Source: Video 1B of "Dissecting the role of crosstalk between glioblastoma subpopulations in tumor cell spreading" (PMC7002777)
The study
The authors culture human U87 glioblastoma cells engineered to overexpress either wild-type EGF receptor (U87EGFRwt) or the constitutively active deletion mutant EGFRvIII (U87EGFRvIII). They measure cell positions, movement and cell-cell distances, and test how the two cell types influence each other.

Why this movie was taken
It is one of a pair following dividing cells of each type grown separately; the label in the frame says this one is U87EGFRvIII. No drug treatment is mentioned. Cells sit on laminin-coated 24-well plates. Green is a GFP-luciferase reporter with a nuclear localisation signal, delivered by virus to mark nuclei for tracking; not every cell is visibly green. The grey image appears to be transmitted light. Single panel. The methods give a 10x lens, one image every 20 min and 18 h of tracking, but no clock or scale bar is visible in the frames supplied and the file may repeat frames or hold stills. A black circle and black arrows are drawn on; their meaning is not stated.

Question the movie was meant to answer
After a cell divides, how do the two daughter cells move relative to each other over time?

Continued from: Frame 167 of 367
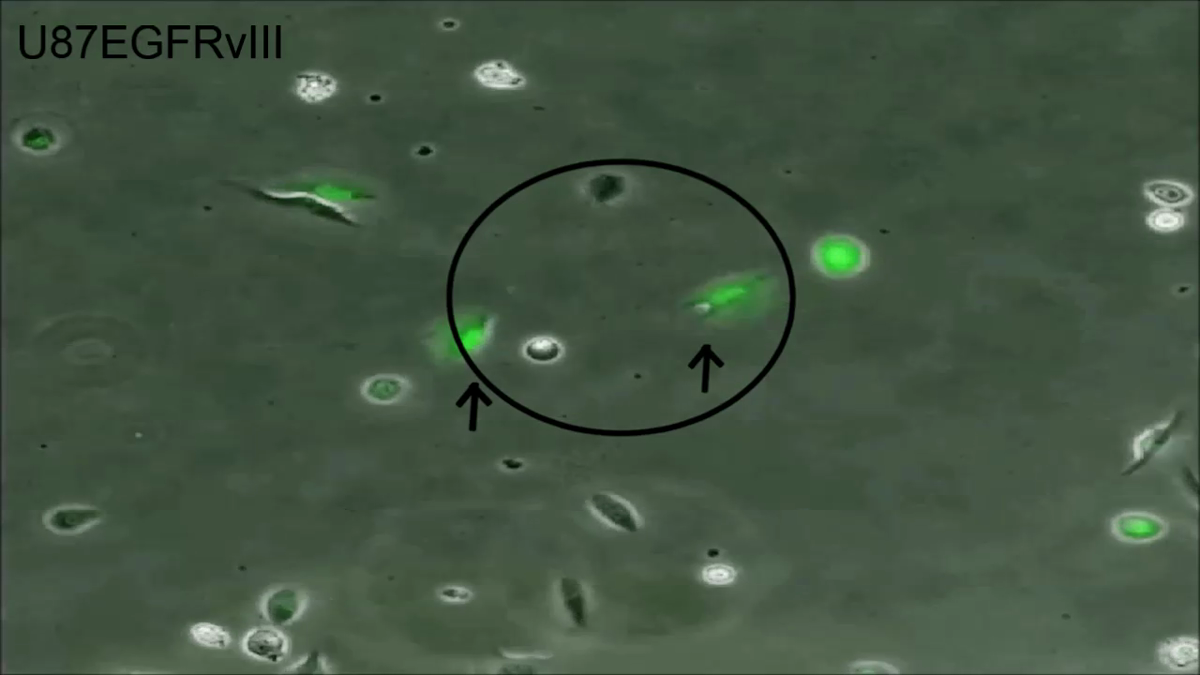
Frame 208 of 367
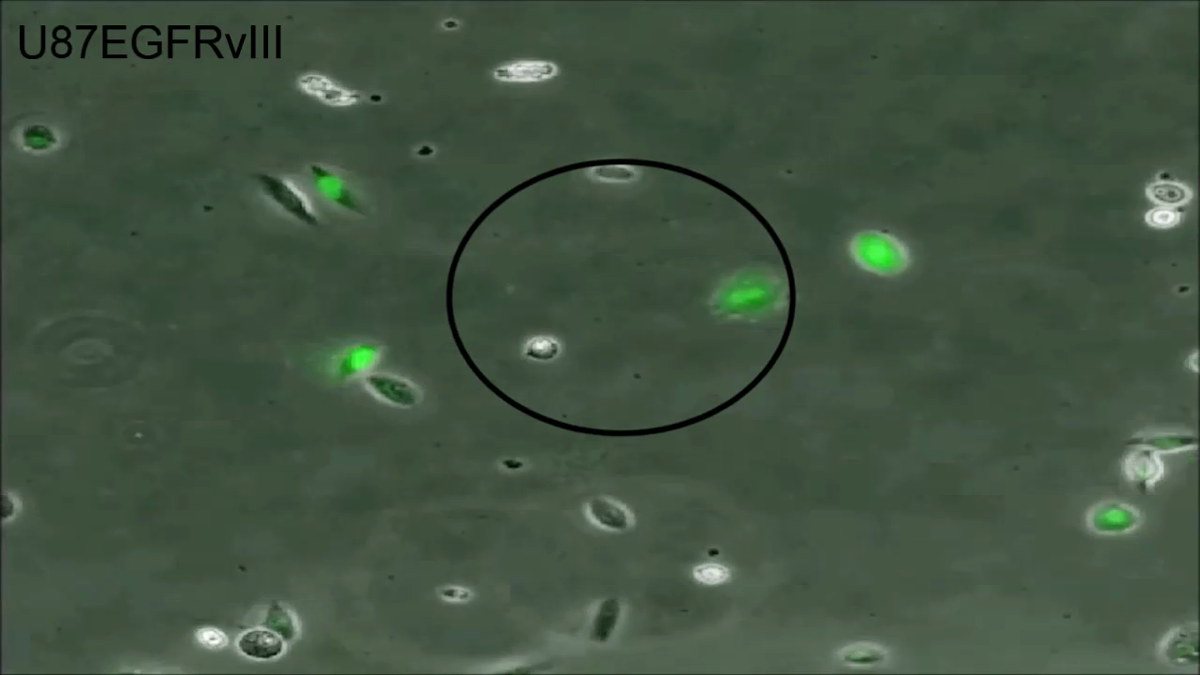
The sisters have resumed dispersing, and almost all of the new distance comes from the left-hand daughter: the gap between their nuclei widens by about half. That daughter first rebuilt a broad outward lamella while its nucleus lagged. The nucleus then moved forward quickly, leaving a thin tail toward its sister that soon disappeared, and later slowed. This fits firm front adhesion followed by myosin-driven rear release. The last pause was therefore only a failed protrusion cycle, and my suggestion that polarity had lapsed was too broad for this daughter.

It also passed close against a weakly positive cell and kept going as that cell elongated, so contact does not always reverse these cells. The right-hand sister wavered toward its sibling, then edged back and spread broadly without a clear front.

The round neighbour shifted outward and became oval with one GFP patch and no furrow, which weakens the mitosis reading. The spindle-shaped GFP cell and its partner parted, then realigned side by side across a narrow gap.

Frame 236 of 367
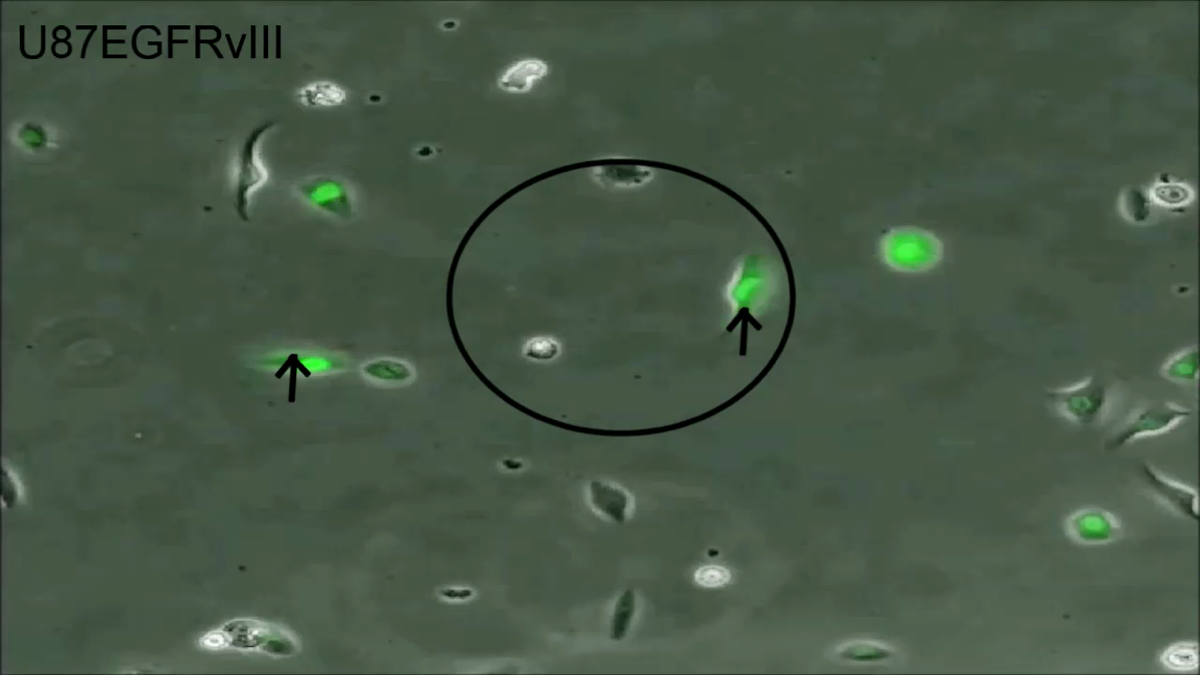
The sisters are still moving apart, but only slowly: the gap between their nuclei grows by roughly a tenth, again mainly through the left-hand daughter. That daughter exchanged its broad lamella for a slender, bipolar shape with a long outward process, and its nucleus then followed. This is consistent with a narrower, firmly attached front guiding myosin-driven advance. The weakly positive cell remains close to its rear, so contact there does not stop it.

The right-hand sister crept toward its sibling, then drew in its broad sheet, turned its long axis across the separation axis and returned to about where it began. It probably lacks a stable front.

The round neighbour became rounder and moved farther outward, with strong GFP but still no furrow; mitosis remains unproven.

Near the field edge, a rounded cell flattened, stretched a thin strand to its neighbour, lost it and became multipolar. The two had come together from separate positions, so this is more likely a broken chance contact than sisters parting.

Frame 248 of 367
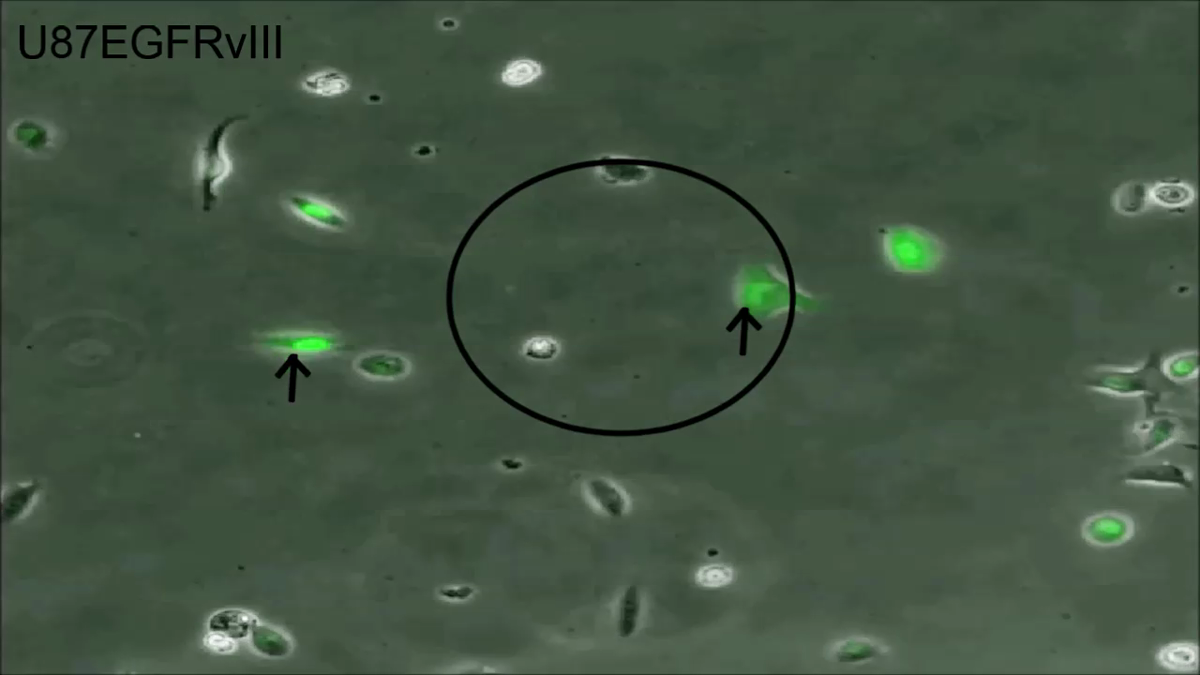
The right-hand sister has rebuilt an outward front and now moves away from its sibling, while the left-hand daughter shuttles. The right-hand sister changed from a narrow body lying across the separation axis into a broad sheet with a process reaching past the circle toward the positive neighbour, and its nucleus edged the same way. This suggests that new adhesions are restoring its polarity; flattening probably explains its dimmer GFP.

The left-hand daughter's nucleus surged outward, drawing out a thin tail toward its sister, then slid back as that tail shortened. Rear adhesions probably held under tension and contraction pulled the body back. The gap therefore widened by about a tenth, then fell to only slightly more than before, with the remaining gain mostly from the right-hand sister.

The round neighbour flattened and grew corners around one GFP patch without dividing, so my mitosis suggestion was probably wrong. Near the right edge, a multipolar cell moved up to its neighbours and extended processes toward them, so dispersal is not universal here.

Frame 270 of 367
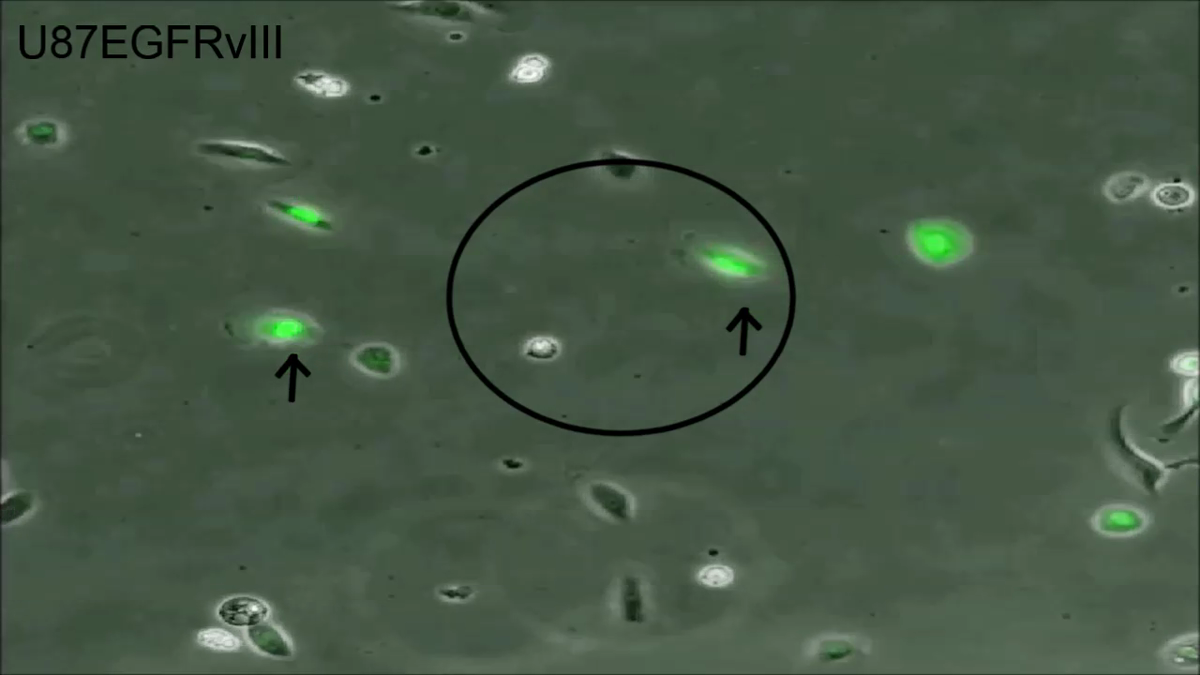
The sisters are no longer gaining distance: the gap between their nuclei is practically unchanged because both end up displaced in the same direction, as in an earlier stall. The right-hand sister lost its outward process, drew its sheet into a narrow body across the separation axis, became compact and then elongated obliquely, with its nucleus nearer its sibling's side. Its front probably lost traction before a new axis formed, so my reading of restored polarity was premature. The left-hand daughter's nucleus went outward, slid back and went outward again as its body shortened, consistent with tension between competing adhesions.

The positive neighbour moved farther outward and stayed broadly rounded around one nuclear GFP patch, undivided. It leaves as the sister withdraws, so mutual contact avoidance is possible but unproven.

The unlabelled partner of the spindle-shaped GFP cell turned nearly a right angle through a multipolar shape, showing how competing protrusions can reset an axis. The right-edge cluster also rearranged, so its contacts appear transient.

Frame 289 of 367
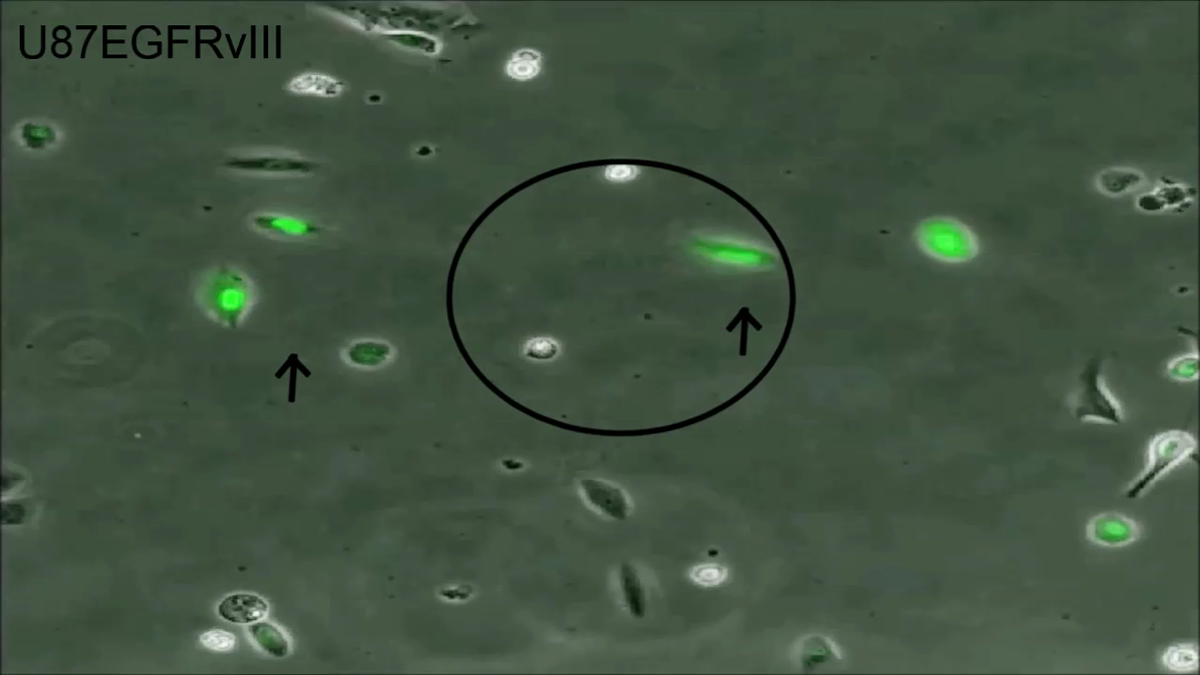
The sisters are separating again, and the left-hand daughter does nearly all of the work. Its nucleus advanced outward in an early burst, with the body spread broadly ahead of it, then veered toward the spindle-shaped GFP cell and slowed, leaving the weakly positive cell behind. The gap between nuclei grew by roughly an eighth. The daughter's body now lies across its earlier path with a short process at one end, so competing adhesions have probably begun to reset its front.

The right-hand sister stretched into a long, thin spindle and turned closer to the separation axis, but its centre hardly moved. It can elongate without advancing, probably because both ends grip laminin.

The round positive neighbour edged outward as an undivided oval. The unlabelled cell at the circle's upper edge rounded abruptly, without a furrow. Near the right edge, a round cell broke into a cluster of lobes, possibly apoptotic blebbing, while two contacting spindle cells below it parted, supporting transient contacts.

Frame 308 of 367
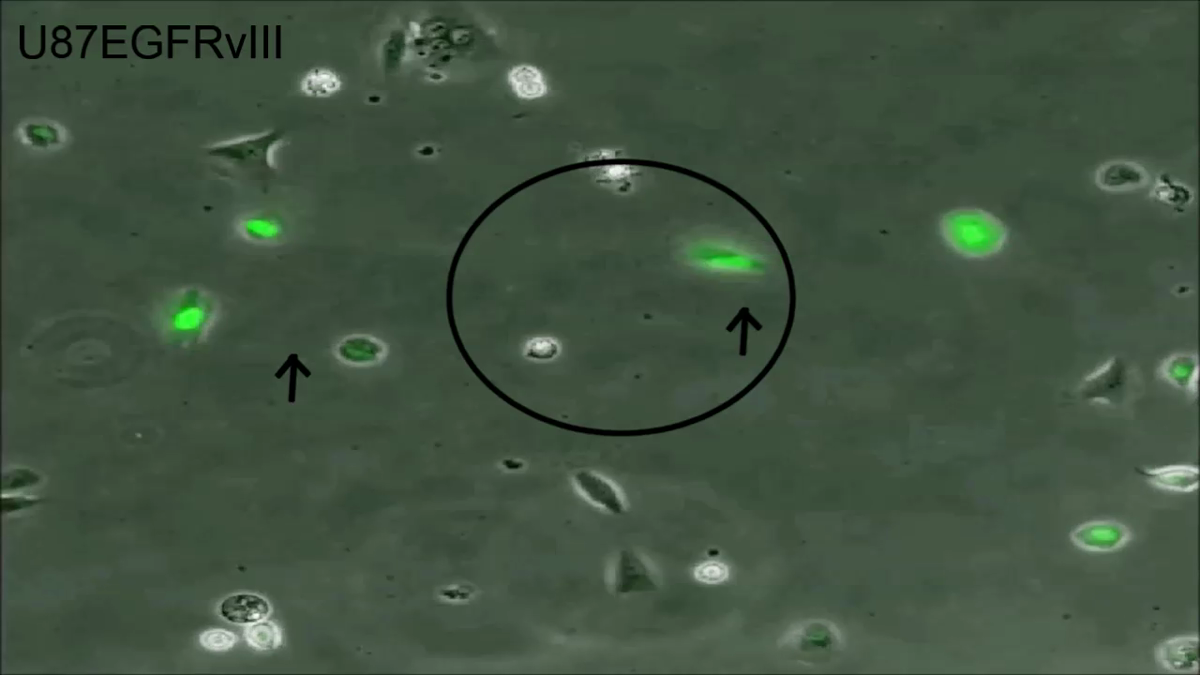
The left-hand daughter keeps carrying the sisters apart, but by a detour. Its body first stretched across the separation axis as its nucleus edged toward the spindle-shaped GFP cell. The nucleus then turned back and moved outward while the body stayed elongated and later shortened. The daughter therefore advanced partly sideways to its own long axis, so the end processes alone probably did not steer it; lateral adhesions may have won the tension. The right-hand sister edged outward and then slid back toward its sibling, trimming a gap gain of nearly a tenth to about a sixteenth.

The spindle-shaped GFP cell compacted and shifted outward; its unlabelled partner contracted, re-elongated and became three-cornered.

The rounded cell at the circle's upper edge grew irregular, with small lobes or fragments around it. Blebbing and possible death now seem likelier than mitosis, though abnormal respreading is possible. The positive neighbour moved farther outward, still undivided.

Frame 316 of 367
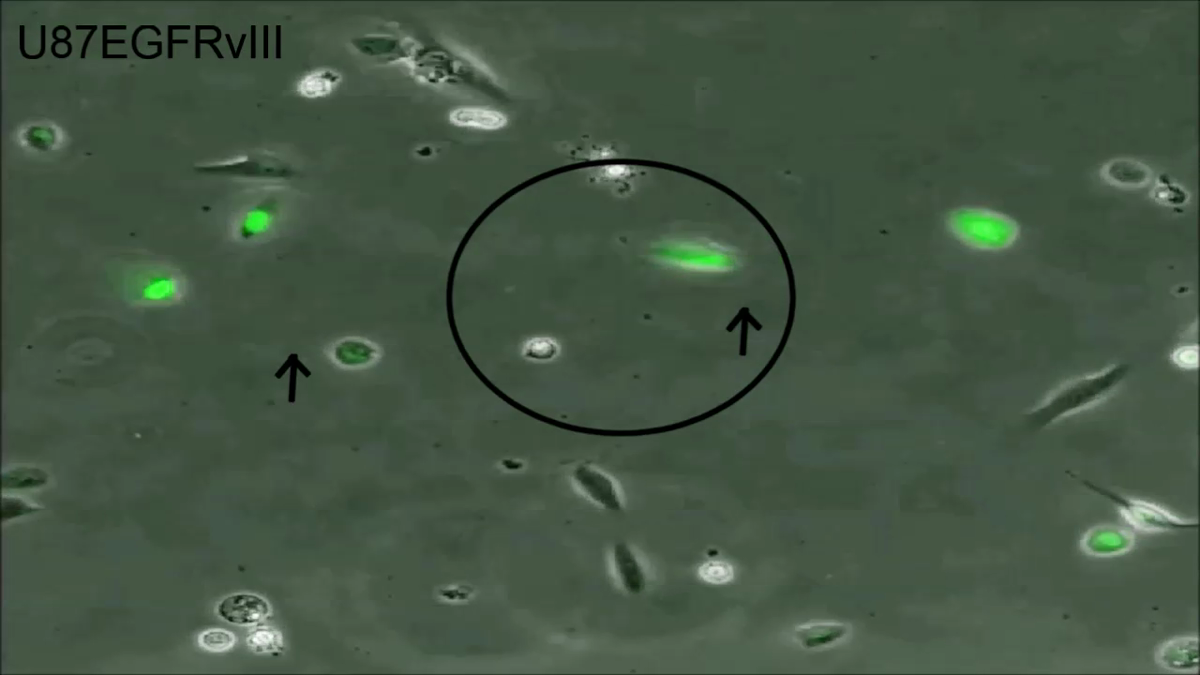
The sisters stop gaining distance because both now migrate the same way: the gap between their nuclei stays nearly constant. The left-hand daughter has left its crosswise shape and spread a broad outward sheet with its nucleus near the rear, so front and rear are again aligned with its travel, probably because new front adhesions won the tension. The right-hand sister's whole body slid steadily toward its sibling as a spindle, keeping its length; both ends probably released and reattached as it went. Across such a wide gap, shared direction is more likely coincidence than following.

The positive neighbour lengthened into an oval and edged away, still undivided. The spindle-shaped GFP cell shortened and turned, while its three-cornered partner resolved into a spindle.

The cell at the circle's upper edge stays fixed among scattered fragments, strengthening the death reading. Above it, a two-lobed refractile cell moved and elongated with a slight waist. This could be late division, but its displacement also fits weak attachment.

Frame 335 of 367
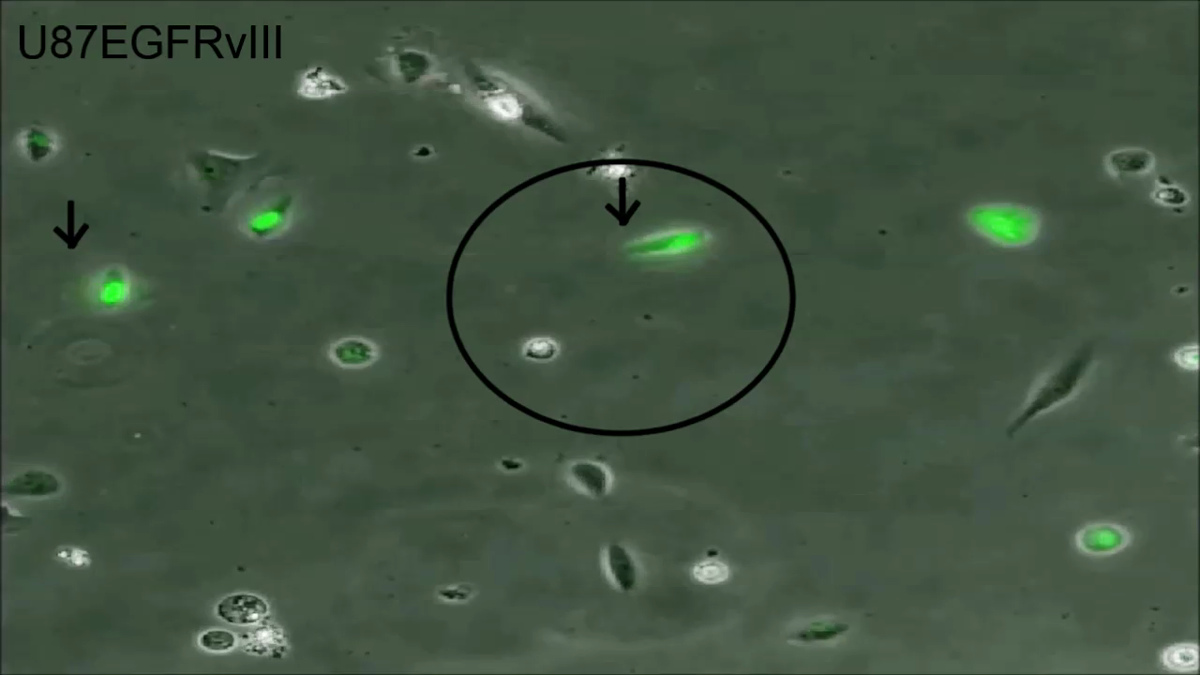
The sisters again migrate in the same direction, with the gap barely changing until a late jump by the left-hand daughter widens it by only a few percent. That daughter's nucleus moved up to the front of its sheet, then paused as the body became a slanted spindle, before the whole cell surged outward and compacted. This fits tension building until the rear adhesions released. The right-hand sister kept creeping toward its sibling and now tapers that way with its nucleus behind, so it looks more polarised toward its travel than before. The repositioned arrows still accompany the same two cells.

The spindle-shaped GFP cell mostly turned, while its partner shortened, swung its axis and spread into a broad three-cornered sheet: spindle and sheet shapes remain interchangeable.

The two-lobed refractile cell compacted and now overlaps the elongated cell beside it without separating, weakening my late-division suggestion. A refractile cell nearby became irregular and lobed, possibly blebbing. The positive neighbour edged outward, still undivided.

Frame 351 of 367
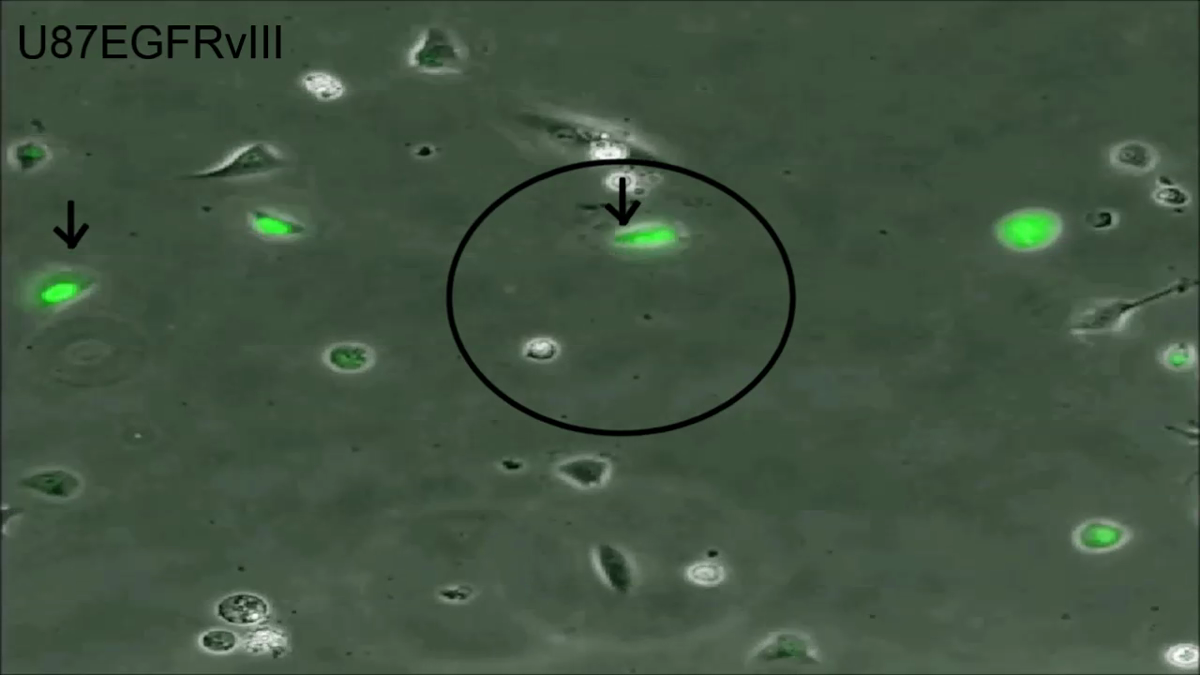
The left-hand daughter advances first, then both sisters migrate the same way, leaving the gap between nuclei only a few percent wider. The left-hand nucleus goes outward, slows and moves again, ending with the body tapered toward its sister, as expected for a front that holds while the rear is drawn in. The right-hand sister shortens, stretches into a slanted spindle, then shortens again with its nucleus nearer its sibling. This inchworm-like cycle probably alternates protrusion with myosin contraction and rear release, so its travel is less smooth than the steady sliding I described earlier.

Above the circle, the refractile body and the elongated cell travel together toward the dying cell, so they are probably attached, perhaps as cell and carried corpse. The dying cell now shifts back and forth beside its fragments, suggesting loose attachment rather than active migration.

The positive neighbour rounds up and moves outward. Its GFP looks as if it fills the cell, but nucleus and cytoplasm are both near the display's ceiling and the signal still falls off toward the edge as before, so this gives no evidence of envelope breakdown; no furrow shows.

